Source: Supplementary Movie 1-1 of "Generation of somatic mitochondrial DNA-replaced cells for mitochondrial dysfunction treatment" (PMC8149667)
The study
The authors lower the mitochondrial DNA of cultured human fibroblasts with a mitochondria-targeted endonuclease (XbaIR), then incubate the cells with mitochondria isolated from another human cell line, and test what becomes of the donor mitochondria and their DNA.

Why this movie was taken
It follows the protein components of the donor mitochondria in a host cell. The host is a single normal human dermal fibroblast with reduced mitochondrial DNA, whose own mitochondria carry EGFP (green). The added mitochondria, isolated from EPC100 cells (human endometrial gland-derived mesenchymal line), carry DsRed2 (red). Single panel, high-resolution microscopy (apparently the Nikon N-SIM S named in the methods). No clock or scale bar is visible in the supplied frames, and frame interval and scale are not given; it is not stated whether successive frames are time points or focal planes.

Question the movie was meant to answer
Where are the added mitochondria relative to the host cell's own mitochondria, and how, if at all, do the two interact?

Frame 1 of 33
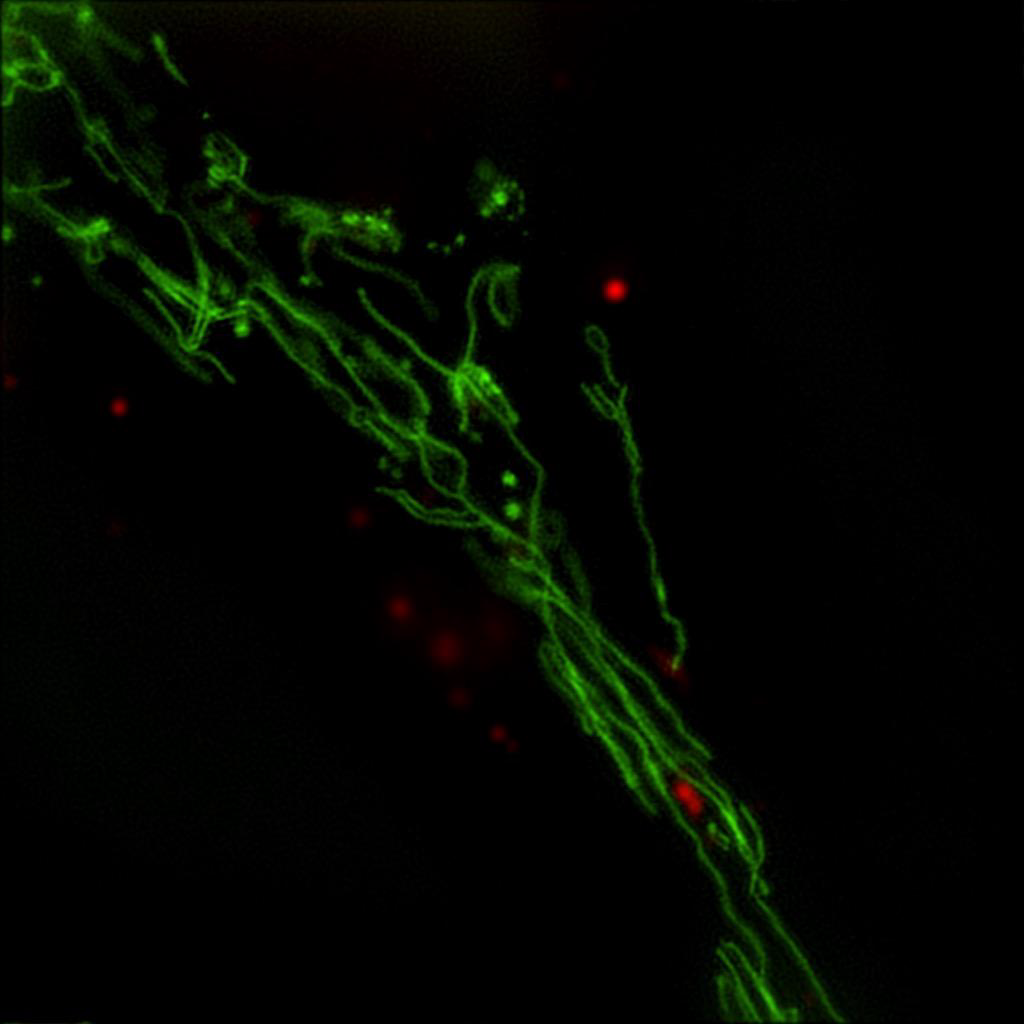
A fibroblast normally keeps its mitochondria as a network of tubules strung along microtubules, continually fusing through mitofusins and OPA1 and dividing through Drp1, so that proteins and mtDNA are shared. This host has had its mtDNA reduced and been given isolated DsRed2-bearing mitochondria. The experiment asks whether these remain outside, sit in an endocytic compartment (macropinocytosis is a known entry route in other cells), or reach the cytosol and meet the EGFP network, where fusion would mix the two proteins.

Despite the mtDNA reduction, the host keeps a largely tubular network: long EGFP-labelled mitochondria bundle along the cell's long axis, tightest in the narrowing extension, as expected for transport along aligned microtubules. Looped ends, small spheres and a few clumped, granular patches suggest local fragmentation or stress, though the frame cannot give the cause. The donor mitochondria are mostly compact, rounded bodies, probably reflecting their isolation. Most lie apart from the network, and some are blurred, so at other depths. One bright cluster sits between tubules in the extension. A fainter, elongated one lies across the lower tip of a solitary tubule, where the two labels overlap; this is the closest contact here, but overlap in one plane proves neither uptake nor fusion, and no DsRed2 runs further up the tubule.

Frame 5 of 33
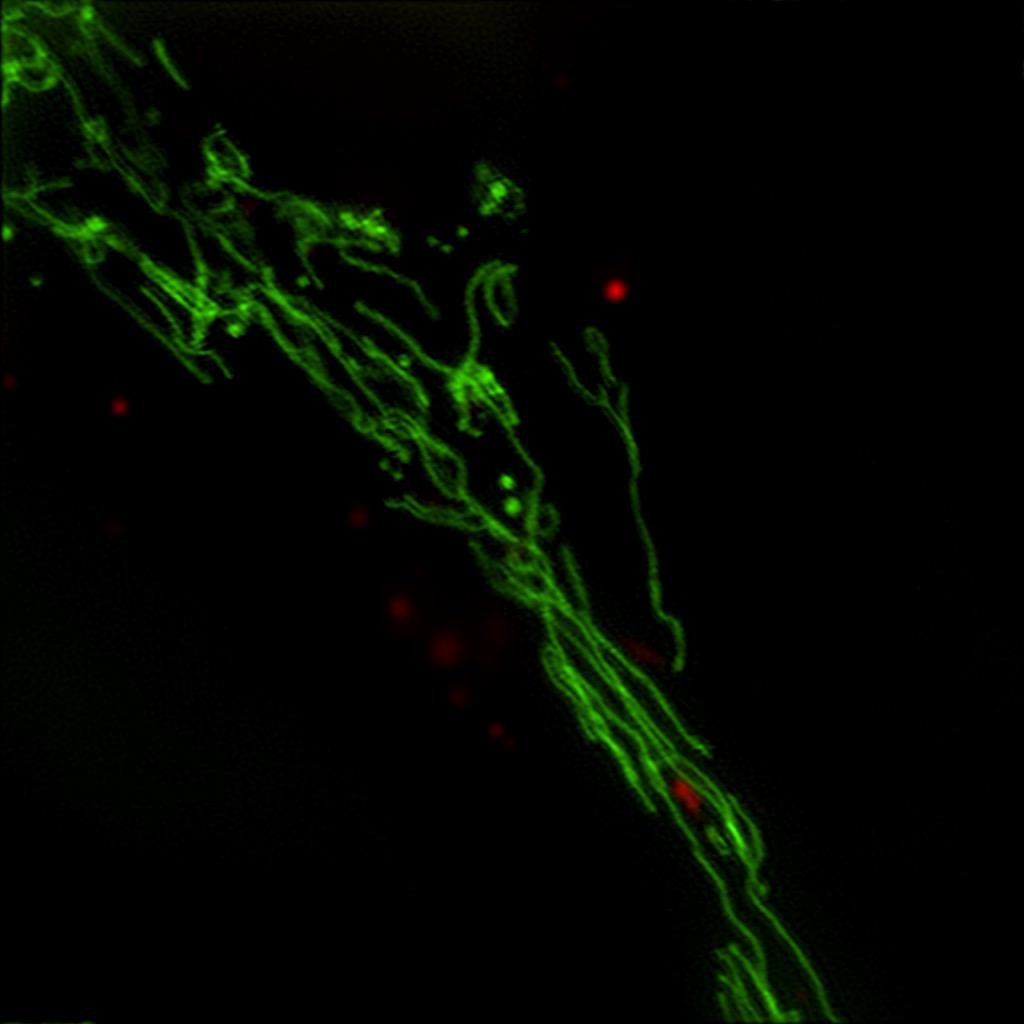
The host's mitochondria are being moved and reshaped individually while the overall network holds its layout. The solitary tubule's folded side branch opens into a longer, straight, thinner arm between the second and third frames, then stays extended. This is probably motor-driven pulling along a microtubule, though a fold coming into focus could look similar. Within the bundle, one pair of free ends draws back slightly and closes up. Such sideways changes mean that time passes between frames, but focus is probably also being stepped through the cell, as it appears to be in companion cells, so an appearance or loss can be a matter of depth.

The faint donor body overlaps the solitary tubule's lower tip for only the first two frames. It then lies beside the tip and moves toward the main bundle while the tip stays still, leaving a clear gap and no visible DsRed2 in the tubule. The contact was therefore brief or only apparent, with no sign of fusion. The bright donor cluster stays lodged between tubules, barely displaced and somewhat dimmer, which could be focus or bleaching. Most outlying donor bodies hold still as the network moves, suggesting they are stuck outside the cell or otherwise uncoupled from its transport.

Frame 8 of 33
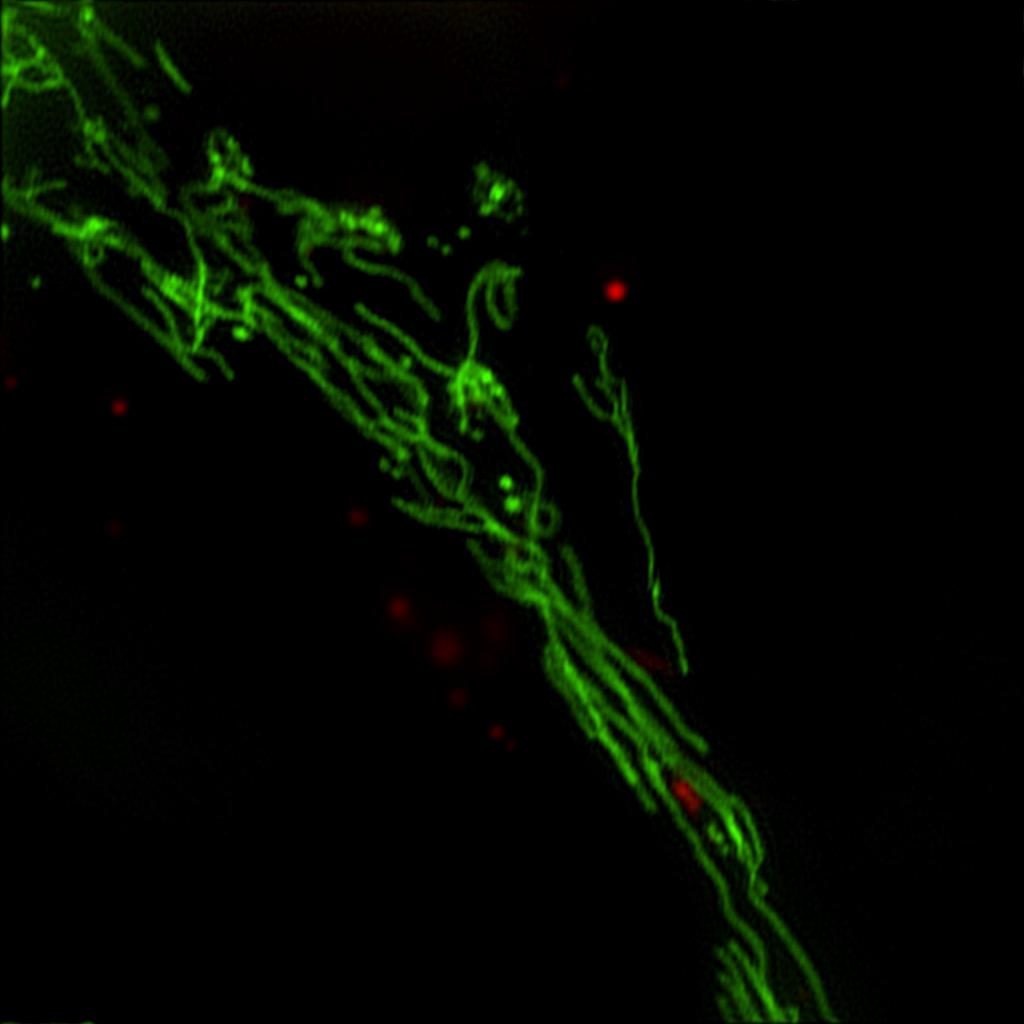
The host's mitochondria keep remodelling tubule by tubule, and the reach of the solitary tubule's side arm proves reversible. The free tip withdraws toward the branch point, mostly in the first step and then more slowly, while the branch itself persists and thickens as it shortens. That suggests lost motor pull or a release from a microtubule, with membrane tension drawing the arm back, rather than fission, since no separate fragment appears. The tubule's lower end straightens over the same interval.

Nearer the cell body, two tubule segments that almost met line up into one continuous strand crossing the network. End-to-end fusion would explain this, but so would sliding into alignment or into focus, and one label cannot tell these apart.

The faint, elongated donor body drifts part of the way back toward the solitary tubule, but the tip straightens away from it, so a narrow gap remains and contact is not renewed. DsRed2 does not appear along the tubule. The bright cluster stays lodged and the outlying donor bodies hold still, so proximity again brings no visible protein mixing.

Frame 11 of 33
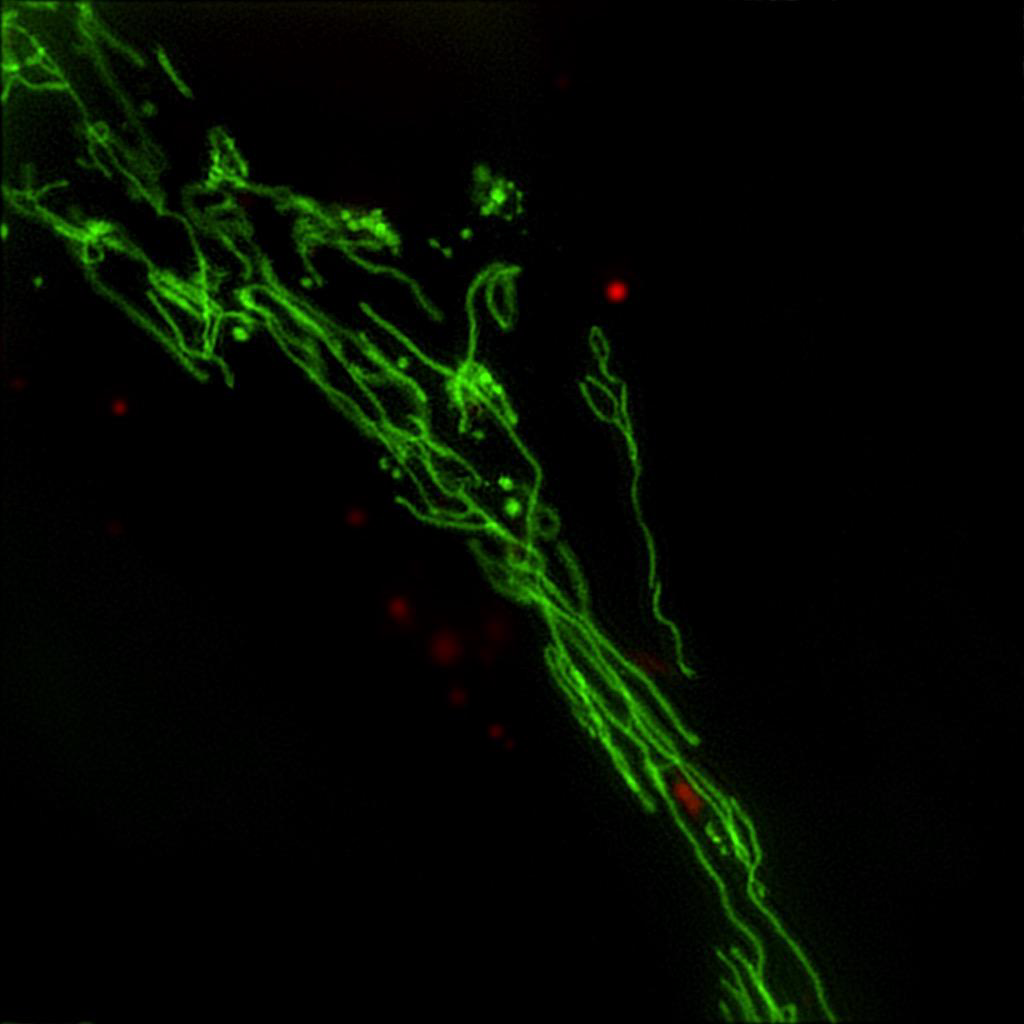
The host's network keeps rewiring locally, with free ends approaching one another without clearly joining. On the solitary tubule, the withdrawn side arm curls toward a second, neighbouring side arm, so that the pair nearly encloses a small eye in the last two frames. A narrow dark break stays between the two tips, so this is close approach of two branch tips rather than a closed ring. In the central bundle, a rounded bend kinks inward where it returns to its neighbour and is then drawn to a point in the last step, with its return limb hard to follow. Stretching, release of a tip and fission would all fit, and one frame is too little to call it a break. The tubules look thinner mainly because focus sharpened, not because they constricted.

The strand crossing the network nearer the cell body stays continuous, although its lower end now resolves into two parallel tubules.

The solitary tubule's lower tip kinks away from the faint donor body, which barely moves. The bright donor cluster remains wedged between tubules, and no DsRed2 spreads along them, so host remodelling still proceeds without visible donor protein mixing.

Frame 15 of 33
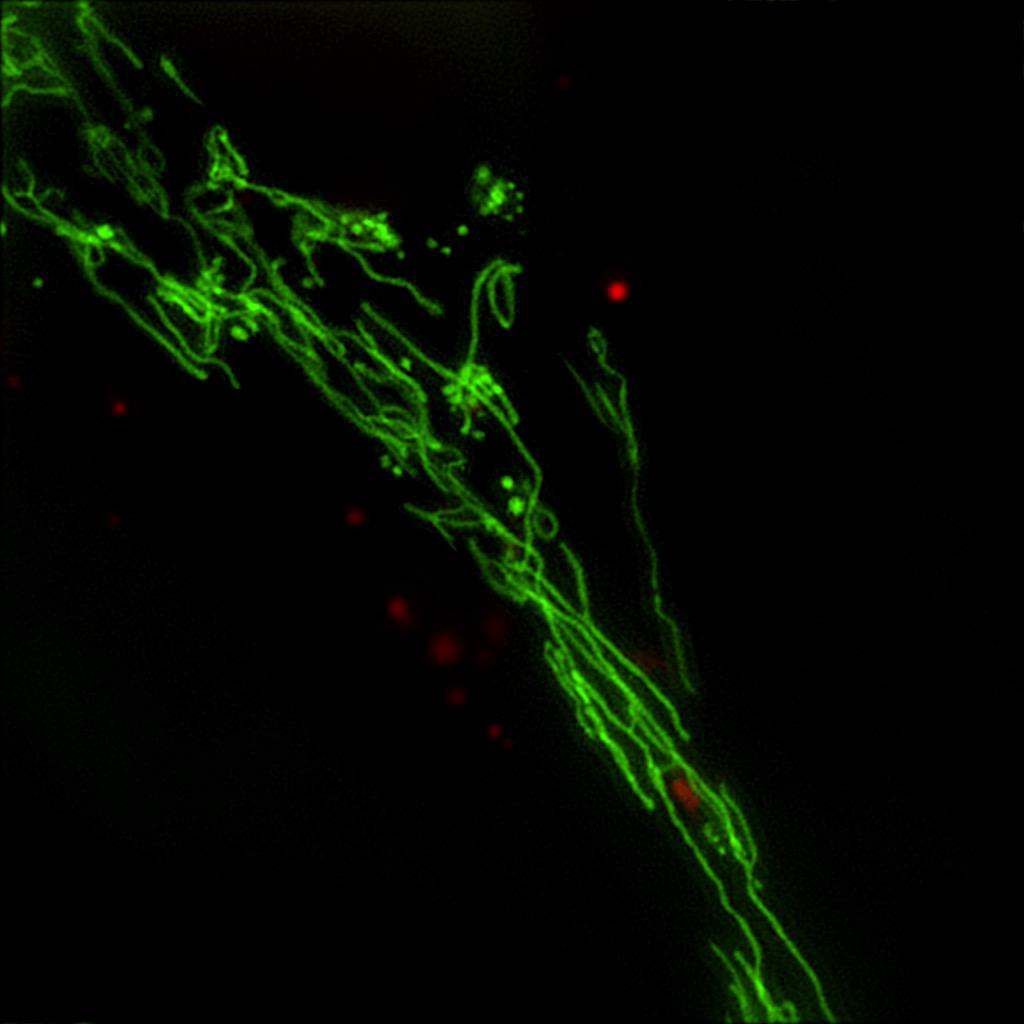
The host's mitochondria undo close approaches about as readily as they make them. On the solitary tubule, the tips of the two side arms draw apart early in the interval, and the outer arm then straightens and points outward as a thinner process in the last two frames. Because a gap always separated the tips, no fusion or division is needed to explain this. Renewed motor pull along a microtubule probably extends the arm. The tubule's lower tip also straightens and reaches slightly further.

In the central bundle, the pointed bend reappears as a continuous hairpin and then shortens and curls, so it had not broken. Nearer the cell body, the crossing strand fades while short, knobbly segments bunch up below it. A faint blurred line remains along its course, so leaving the focal plane explains most of the loss; division followed by recoil is possible but not shown.

The lower tip passes the faint donor body without clear contact, and the bright donor cluster barely shifts. Faint DsRed2 spots near a granular host clump and within the bundle suggest proximity at most; no DsRed2 spreads along any tubule.

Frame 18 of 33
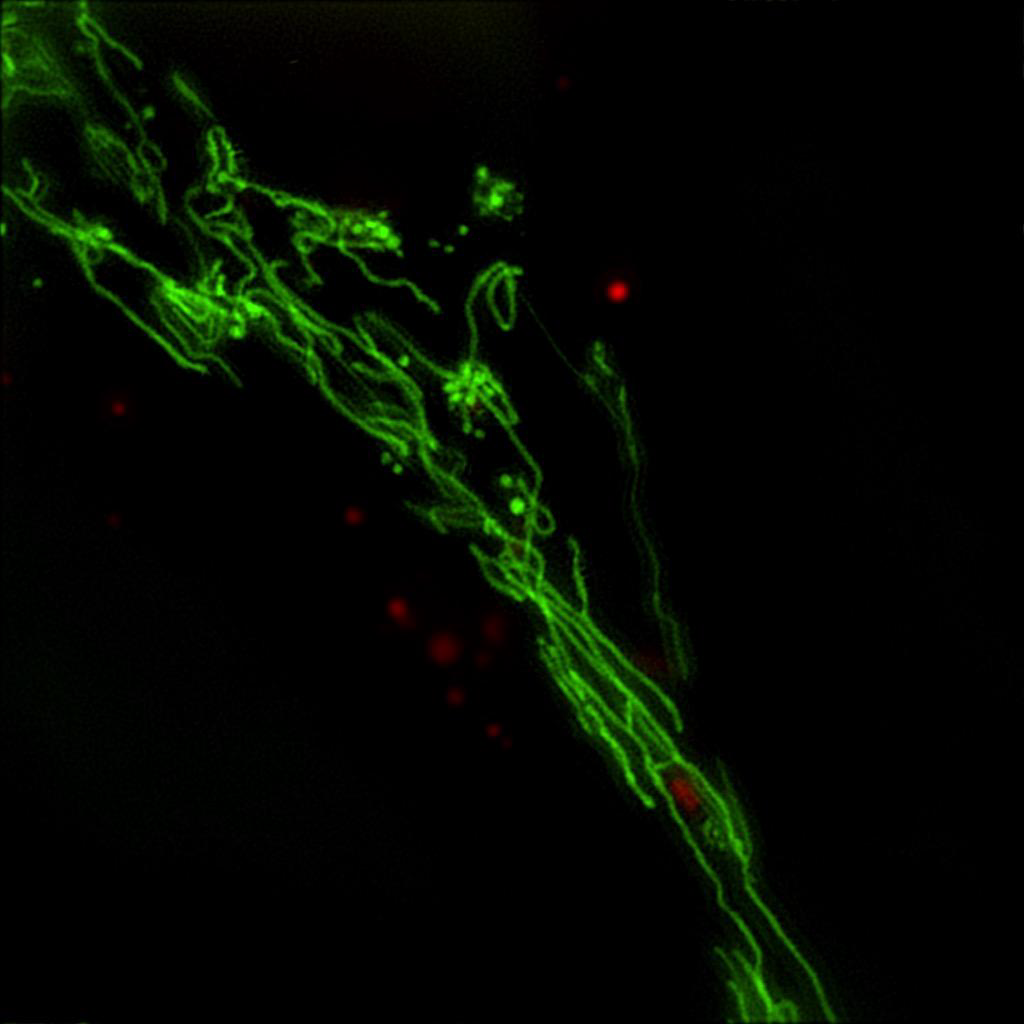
The side arm of the solitary tubule is now being drawn into a long, very thin strand that crosses open cytoplasm toward the hooked tubule of the main network. It advances quickly over the first two steps, then slows as its tip nears the hook. In other cells, kinesin such as KIF5B pulls thin tubules out of mitochondria along microtubules; that is probably what happens here, and it supports the renewed pull I suggested earlier. The strand is much fainter than its parent, as expected if membrane is stretched into a narrow tube holding little EGFP-labelled matrix. Such extension can bring separate mitochondria within fusion range, but the tip shows no clear join.

Elsewhere the network keeps its layout. Doubled, hazy outlines on several tubules probably reflect defocus in the reconstruction rather than lengthwise splitting.

The donor bodies, including the wedged cluster, barely move, and DsRed2 enters neither the new strand nor the surrounding tubules: the host mitochondria are reaching toward each other, not toward the donors.

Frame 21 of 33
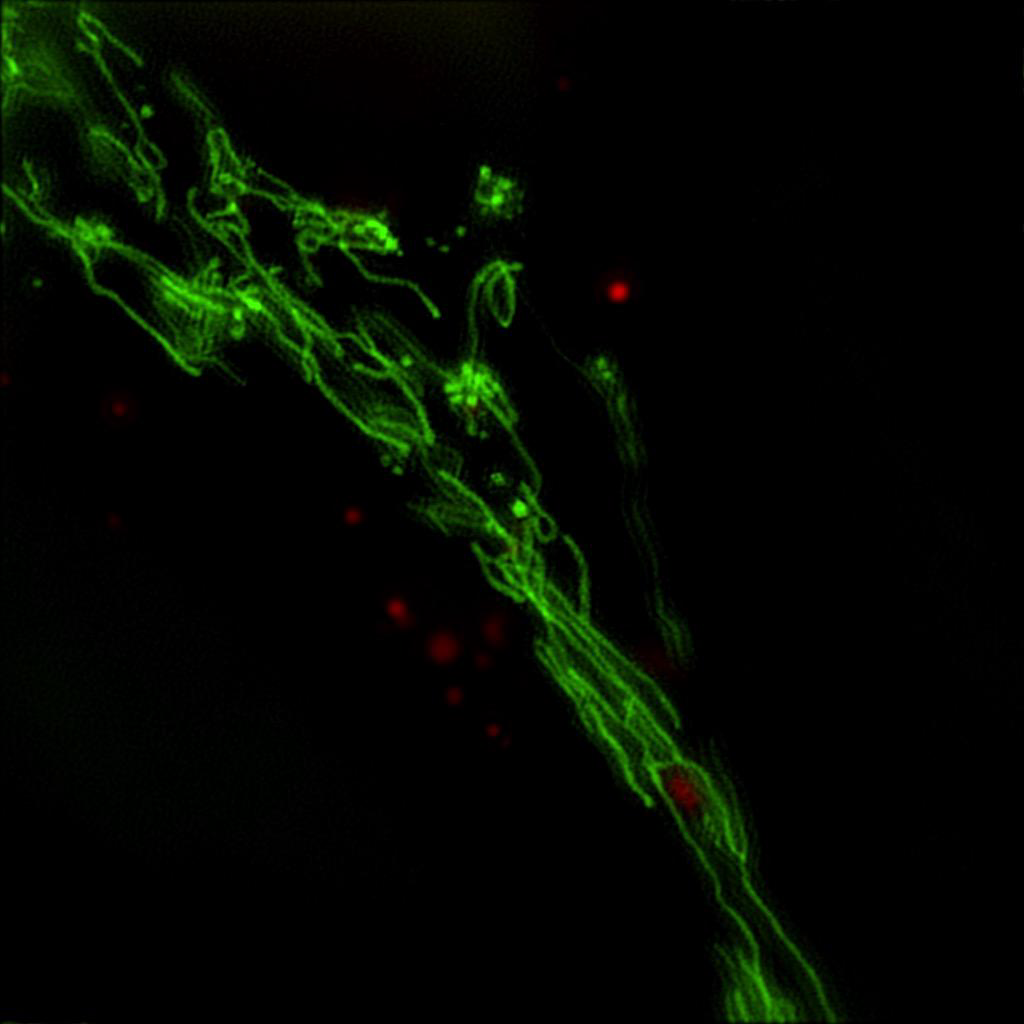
One end of the solitary tubule is shortening while the strand it sent out holds its reach. The looped upper end beside the strand's base draws down along the tubule into a compact, beaded clump, probably as the membrane recoils or is pulled in by motors. The thin strand no longer advances, and it does not pull back either: it keeps its far end near the hooked tubule and becomes fainter and slightly bowed. An attachment at its tip could hold it there. Growing blur along the tubule means defocus could account for some of the fading, and the tip still shows no join with the main network.

In the central bundle, a long tubule that was sharp and continuous appears to open a gap between two facing ends. A faint, blurred line still links those ends, so a stretch lying at another depth is more likely than Drp1-driven division. Lower down, a free side branch bends over, bringing its tip close to a neighbouring loop.

The donor bodies, including the wedged cluster, stay put, and no DsRed2 spreads into the separating or bending tubules.

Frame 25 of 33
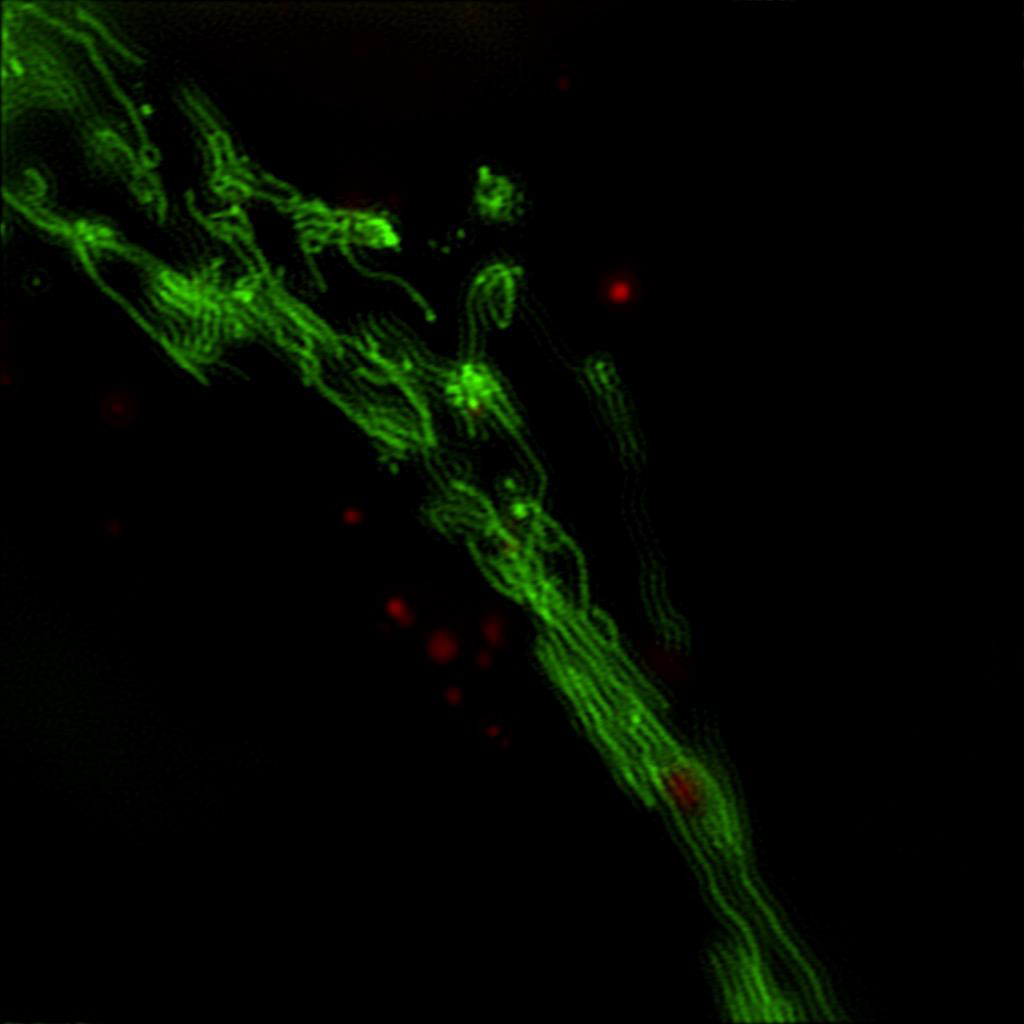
The host's network mostly holds its arrangement over this interval, and its clearest rearrangements lie along the edge of the bundle. The free side branch that had bent toward a neighbouring loop now meets it, so the two trace a continuous arch. Tip-to-side fusion is possible, but overlap would look the same. Just below, on the side facing the faint donor body, a small nub stands out from the bundle and lengthens into a hairpin loop lying back along it. A tubule may be buckling or being drawn outward, or a bend at another depth may be coming into focus; it does not reach the donor.

The thin strand from the solitary tubule neither retracts nor breaks; a microtubule or attachment at its tip may be holding it. It blurs evenly along its whole length, so it lies nearly flat, which favours true extension over an inclined tubule passing through focus. It runs close to the hook, but no join is resolved.

The parallel outlines spreading through the network come from growing defocus, not new tubules, and they prevent checking whether the gap in the central bundle was true fission.

The donor bodies keep their positions, including the wedged cluster, and no DsRed2 appears along host tubules, so there is still no visible protein mixing.

